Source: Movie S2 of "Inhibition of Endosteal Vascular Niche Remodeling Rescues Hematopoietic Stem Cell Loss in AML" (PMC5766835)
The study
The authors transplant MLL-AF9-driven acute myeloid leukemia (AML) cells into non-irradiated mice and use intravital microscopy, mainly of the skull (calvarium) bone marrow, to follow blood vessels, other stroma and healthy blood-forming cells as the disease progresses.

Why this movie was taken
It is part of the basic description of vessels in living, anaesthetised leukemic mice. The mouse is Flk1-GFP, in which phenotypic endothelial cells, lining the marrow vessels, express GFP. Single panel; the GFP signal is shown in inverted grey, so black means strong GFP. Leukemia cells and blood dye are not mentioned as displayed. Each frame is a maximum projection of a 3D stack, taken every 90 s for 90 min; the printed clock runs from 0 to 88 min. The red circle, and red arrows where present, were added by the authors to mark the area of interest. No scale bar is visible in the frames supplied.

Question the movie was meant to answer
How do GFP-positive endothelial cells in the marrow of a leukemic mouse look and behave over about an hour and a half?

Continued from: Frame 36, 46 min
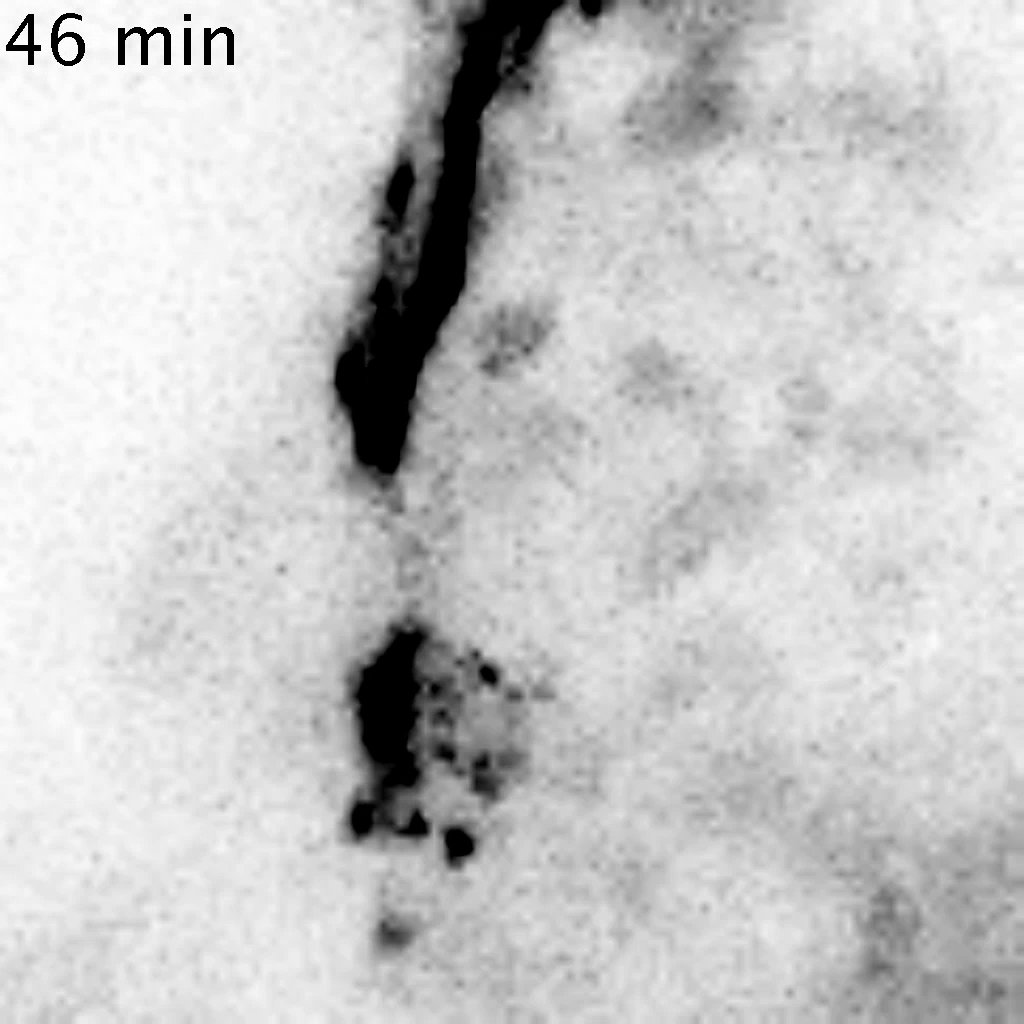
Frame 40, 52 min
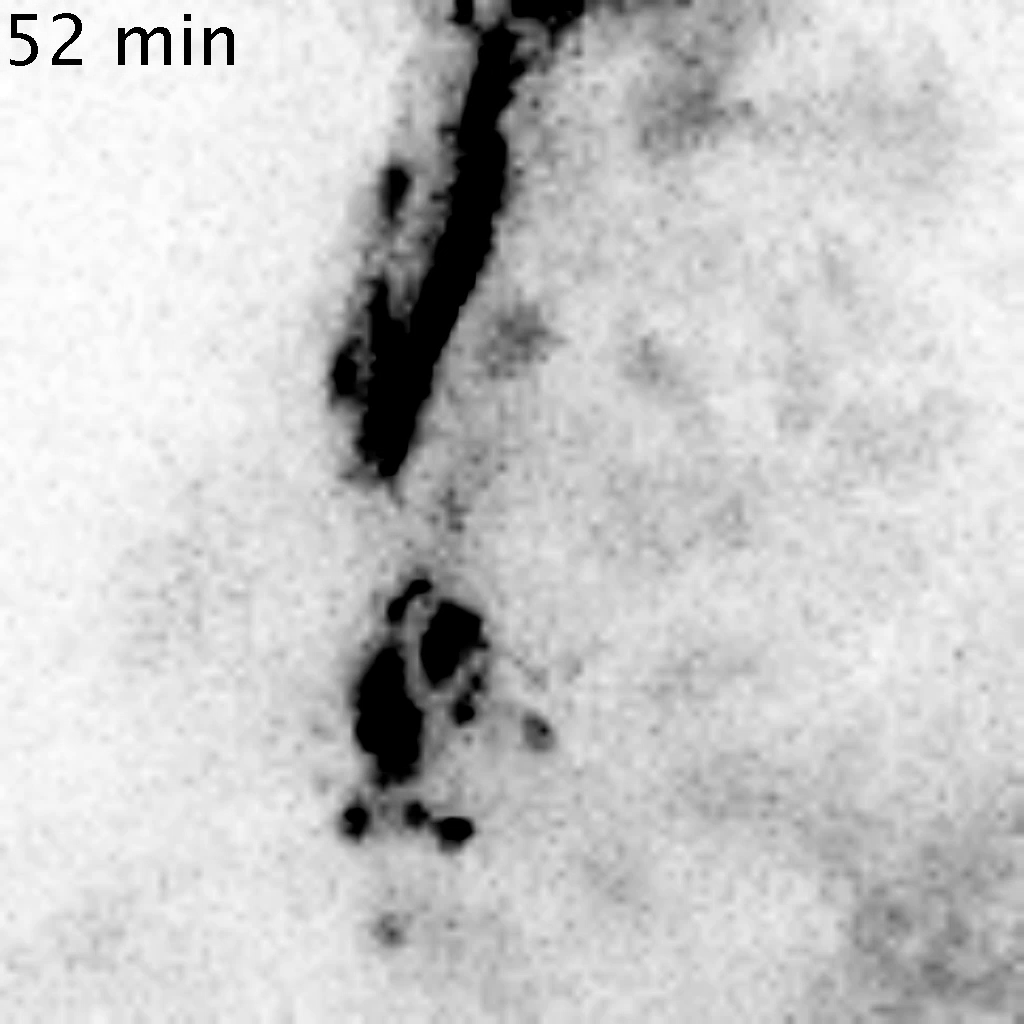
The dying-looking endothelial cell appears to be splitting its dense body and throwing out a large bleb. The fine granules on its marrow side first gather against the dense body at 48–49 min. A strongly GFP-positive lobe then pushes from its vessel-facing pole at 51 min, and by 52 min a large, smooth body lies beside it, divided from it by a narrow, dim space. So fast a change, at this size, fits actomyosin contraction forcing cytoplasm into an apoptotic bleb, though granules regrouping, perhaps inside a phagocyte, could also contribute. My earlier picture of steady breakdown into small granules was therefore too simple.

The rounded pale space closes as the granules gather, so it was not a lasting compartment, which weakens the phagocyte reading. The three spheres at the far pole barely move, so the activity is local. The vessel segment's flanks part slightly, without fragmenting, and only faint patchy signal spans the gap.

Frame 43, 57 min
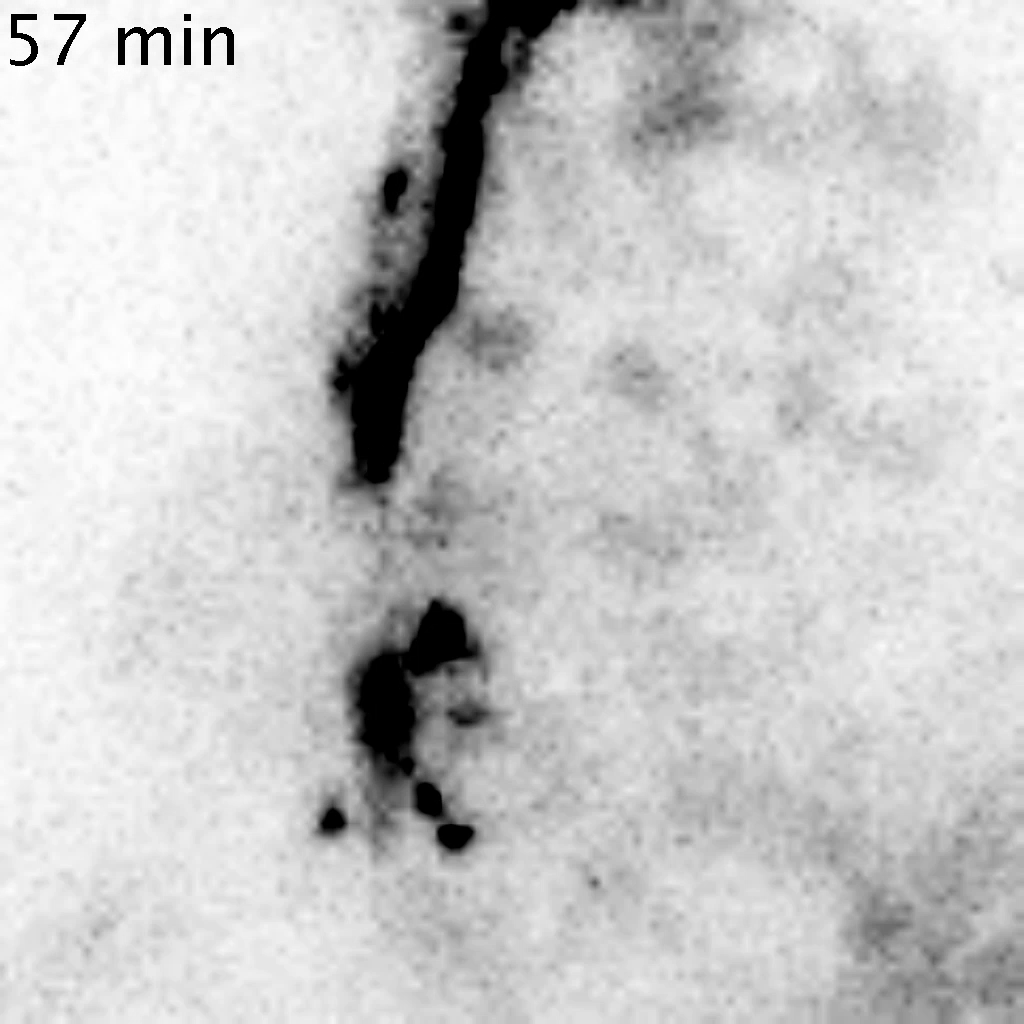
The dying-looking endothelial cell keeps reshaping its pieces while losing small ones. The large vessel-facing lobe flattens into an arc by 54 min, clearly apart from the smaller dense body, then touches it again at 55–57 min, so my suggestion of a split at 52 min was premature; a narrow bridge may have persisted. Repeated change of shape fits a bleb still under actomyosin tension, or soft debris squeezed by unlabelled neighbours.

The short chain at that pole, the outlying marrow fragment and the distal dot all fade by 54–55 min. They may be cleared, quenched in acidic phagosomes or simply out of the imaged depth. At the far pole, one sphere moves outward while another lines up with the dense body, so sealed pieces persist but are pushed individually.

The vessel segment's marrow-side flank kinks and closes on its partner, whose outer spot stays put. A faint, shape-changing marrow cell lies against the kink, but neighbouring tissue shifts too, so whether it presses on the flank is unclear.

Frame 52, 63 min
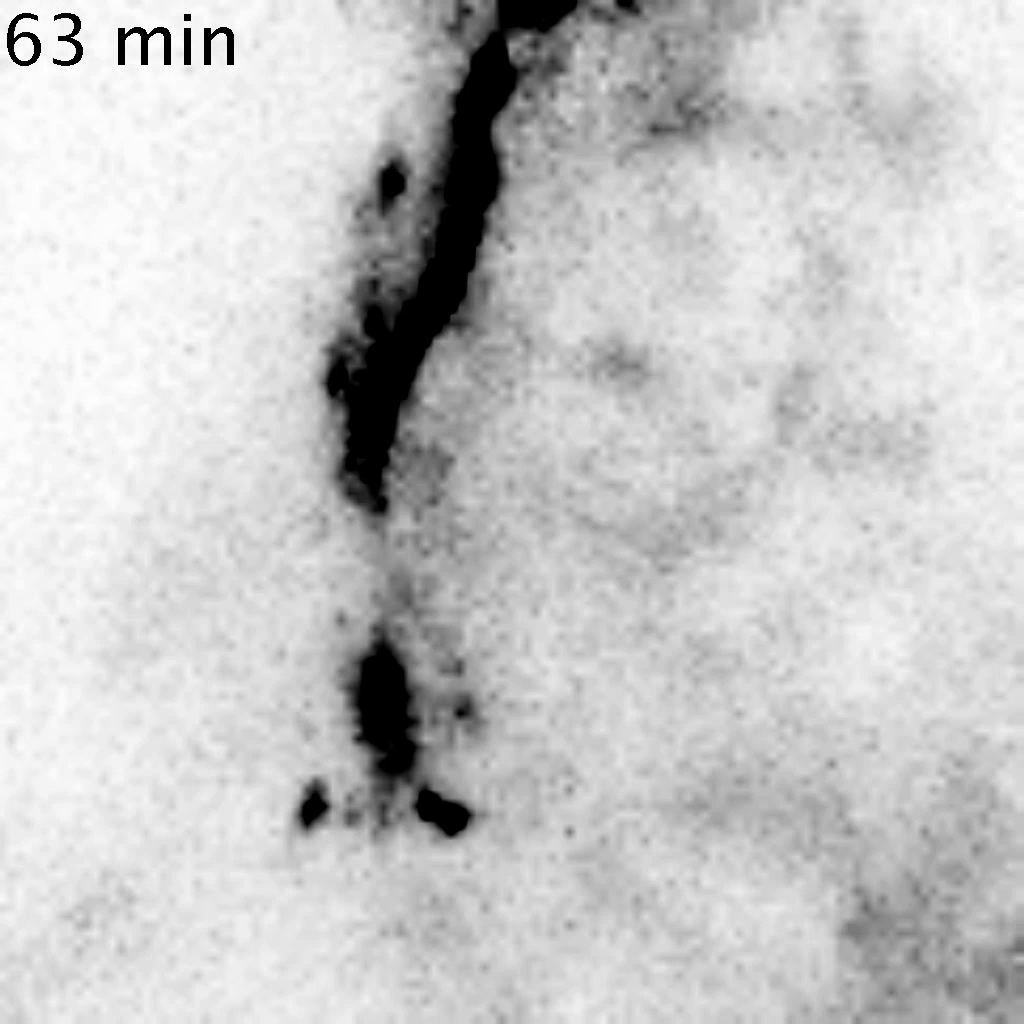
The dying-looking endothelial cell sheds its largest fragment, which then vanishes. The vessel-facing lobe, still touching the dense body at 57 min, stands clear of it at 58 min, where the authors' arrow points, and is gone at the next time point, 60 min, leaving only faint granular signal. This supports the split I withdrew earlier, at least by 58 min. The other pieces keep their size, so general bleaching or loss of focus is unlikely, although the vessel segment brightens at the same step, so a small depth shift cannot be excluded.

Loss within a single 90 s interval seems too quick for quenching in an acidifying phagosome. The fragment was more probably swept off by blood, carried out of the imaged volume by an unlabelled cell, or ruptured, releasing its GFP. Rejoining the dense body is less likely: the fragment covered about two fifths of that body's area, but the body gains only about a twentieth at 60 min and is slimmer again by 63 min.

At the far pole, two spheres press into one short rod, through contact or fusion, while the outlying sphere persists. The vessel segment remains unfragmented, and only faint signal spans the gap.

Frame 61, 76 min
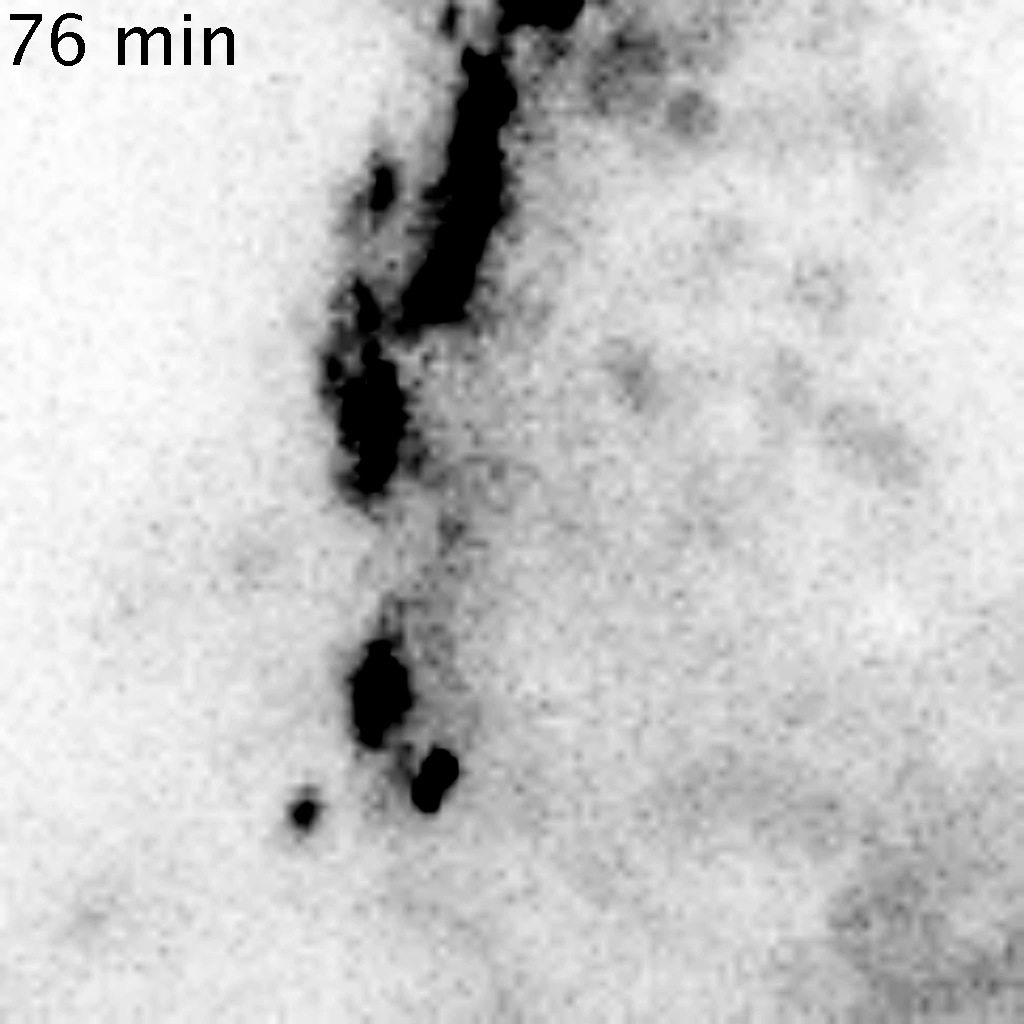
The vessel segment, intact through 67 min, now appears to part along its marrow side. The strand that joined its proximal piece to the former blunt end thins to a thread by 69 min and is interrupted by 70 min, and that notch is still open at 76 min. So abrupt a change suggests endothelial cells under tension parting at a weakened junction, or a thin process snapping and recoiling. The separation is not complete: a column of small, strongly GFP-positive clumps along the outer flank still touches both pieces. The proximal piece thickens afterwards, which fits retraction, but the whole segment's signal also rises, so projection may contribute. A faint cell sits at the break from about 67 to 73 min, but whether it pushed through is unknown. A tilt could also separate overlapping flanks, so rupture of the vessel is unproven. Neither piece has yet broken into spheres, so this is not clearly death.

In the dying-looking cell, the dense body shortens. The far-pole rod turns, draws closer and looks two-lobed again, favouring contact over the fusion I considered at 63 min. The outlying sphere persists. Sealed debris therefore lasts while small granules fade.

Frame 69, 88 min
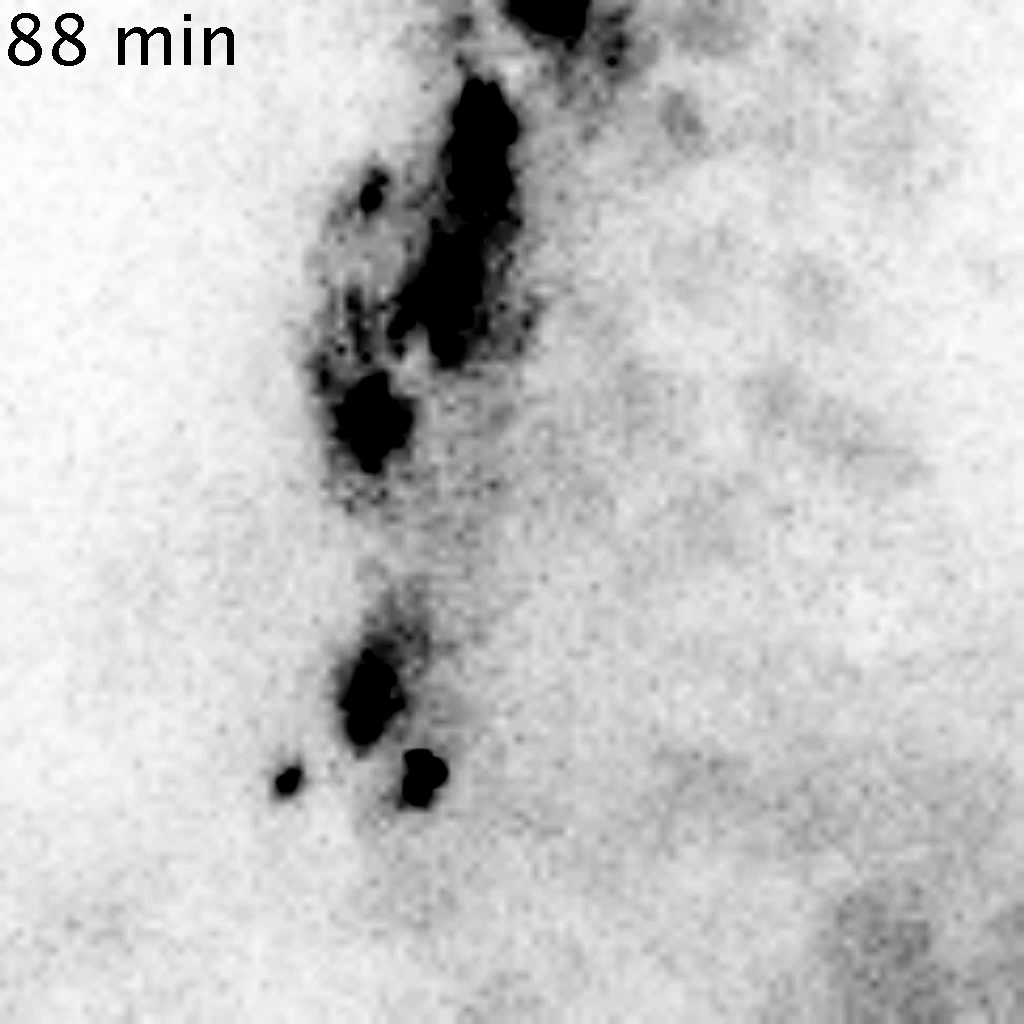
The endothelium of the parted vessel segment is now becoming ragged. The former blunt end tapers away from the rest of the segment, toward the dying-looking cell, through 87 min, then by 88 min is a compact body fringed by granular GFP. The proximal piece becomes fork-ended from about 82 min and spreads granular signal toward the marrow, so it broadens rather than contracts, and its other end stands clearer of the neighbouring endothelium. Small clumps along the outer flank still link the two pieces for most of this time; they separate clearly only at 85–87 min and touch again at 88 min. Cells retracting after losing junctions or matrix adhesion would look like this. It could also be early death, as the graininess recalls the first cell's early stages, but no detached spheres form, and a depth shift could mimic some of the change.

In the dying-looking cell, the dense body persists while faint granules reach across the gap at 82 min, then remain mainly as a cap on its vessel-facing pole. The two-lobed debris stays put. The outlying sphere drifts outward from about 81 min, and between 87 and 88 min a sphere appears nearer; it was probably pushed or carried back by an unseen cell, though this is seen only in the last frame. Break-up thus takes well under 90 minutes, but clearance remains incomplete when the movie ends.

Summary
Endothelial cells keep a marrow vessel whole by staying spread, gripping matrix and holding junctions with their neighbours; a cell that loses these supports or starts to die contracts and breaks up. Here an isolated Flk1-GFP-positive cell, or tight cluster, begins as a solid spindle (0 min), loses GFP from its middle (4–12 min) and becomes granular and clumped (16–25 min). It then rounds into lobes and discrete spheres (31–39 min), throws out a large bleb-like body (51–52 min) that stands clear at 58 min and is gone at 60 min, and ends as a dense remnant with two smaller bodies (88 min). This most resembles apoptosis, probably driven by actomyosin contraction, though no death marker confirms it. The neighbouring vessel segment stays continuous until about 67 min. Its flanks part and close, but mostly in step with changes in overall signal, so depth shifts explain much of this. Its marrow-side strand parts by 70 min, while small clumps along the outer flank still link the pieces, and both look ragged by 88 min.

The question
The movie answers the question partly. Over 88 min these endothelial cells are not a stable lining: one cell or cluster fragments in place (compare 0, 25, 39 and 57 min), and a nearby segment loses its marrow-side continuity between 67 and 70 min. The fragmentation is clear, because the spheres separate and move individually while the vessel nearby stays bright. In the healthy mouse recorded for the same study, strongly GFP-positive cell bodies keep their places for 88 min without forming spheres. Their strongly positive area nevertheless falls by about two fifths at around 20 min and recovers, and one cell looks pinched, so dimming, thinning or an apparent pinch alone does not show damage. Apoptosis is the best reading, but it is inferred from shape. Whether the segment truly ruptured, and whether blood flowed through it, remains open. One small field per condition, without visible leukemia cells, cannot show that AML caused the loss, or how common it is.

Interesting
1. The vessel segment begins to part after its neighbour fragments (69–88 min). Damage might spread through lost tension, lost flow or a shared insult, including phototoxicity. Confidence that the marrow-side strand parts is moderate, that the segment is severed low, and in any link low. Blood dye, a caspase reporter and equally illuminated healthy marrow would test this.

2. Sealed GFP-positive debris lasts to 88 min, while the largest fragment disappears within one 90 s interval (58–60 min). Clearance may be slow locally, with occasional removal by blood or phagocytes; in zebrafish brain, microglia migrate to apoptotic endothelial cells and engulf them (PMC6031709). Persistence is fairly certain, but the route is a guess. Labelled macrophages, blood dye and a pH-stable second fluorophore would separate uptake, washout and quenching.

3. The break-up is not one-way: granules regroup before the large lobe appears (48–52 min), and that lobe separates, touches the dense body again and separates once more (52–58 min). The dense body loses about a third of its area as the lobe appears, so the lobe probably came largely from it. Contractility may persist late in dying, or an unseen phagocyte may squeeze the debris. Confidence is low to moderate; the earlier thickening at 28–31 min is weaker evidence, because the segment brightens at the same time. Membrane and myosin reporters in faster 3D imaging, with ROCK inhibition, would distinguish these.

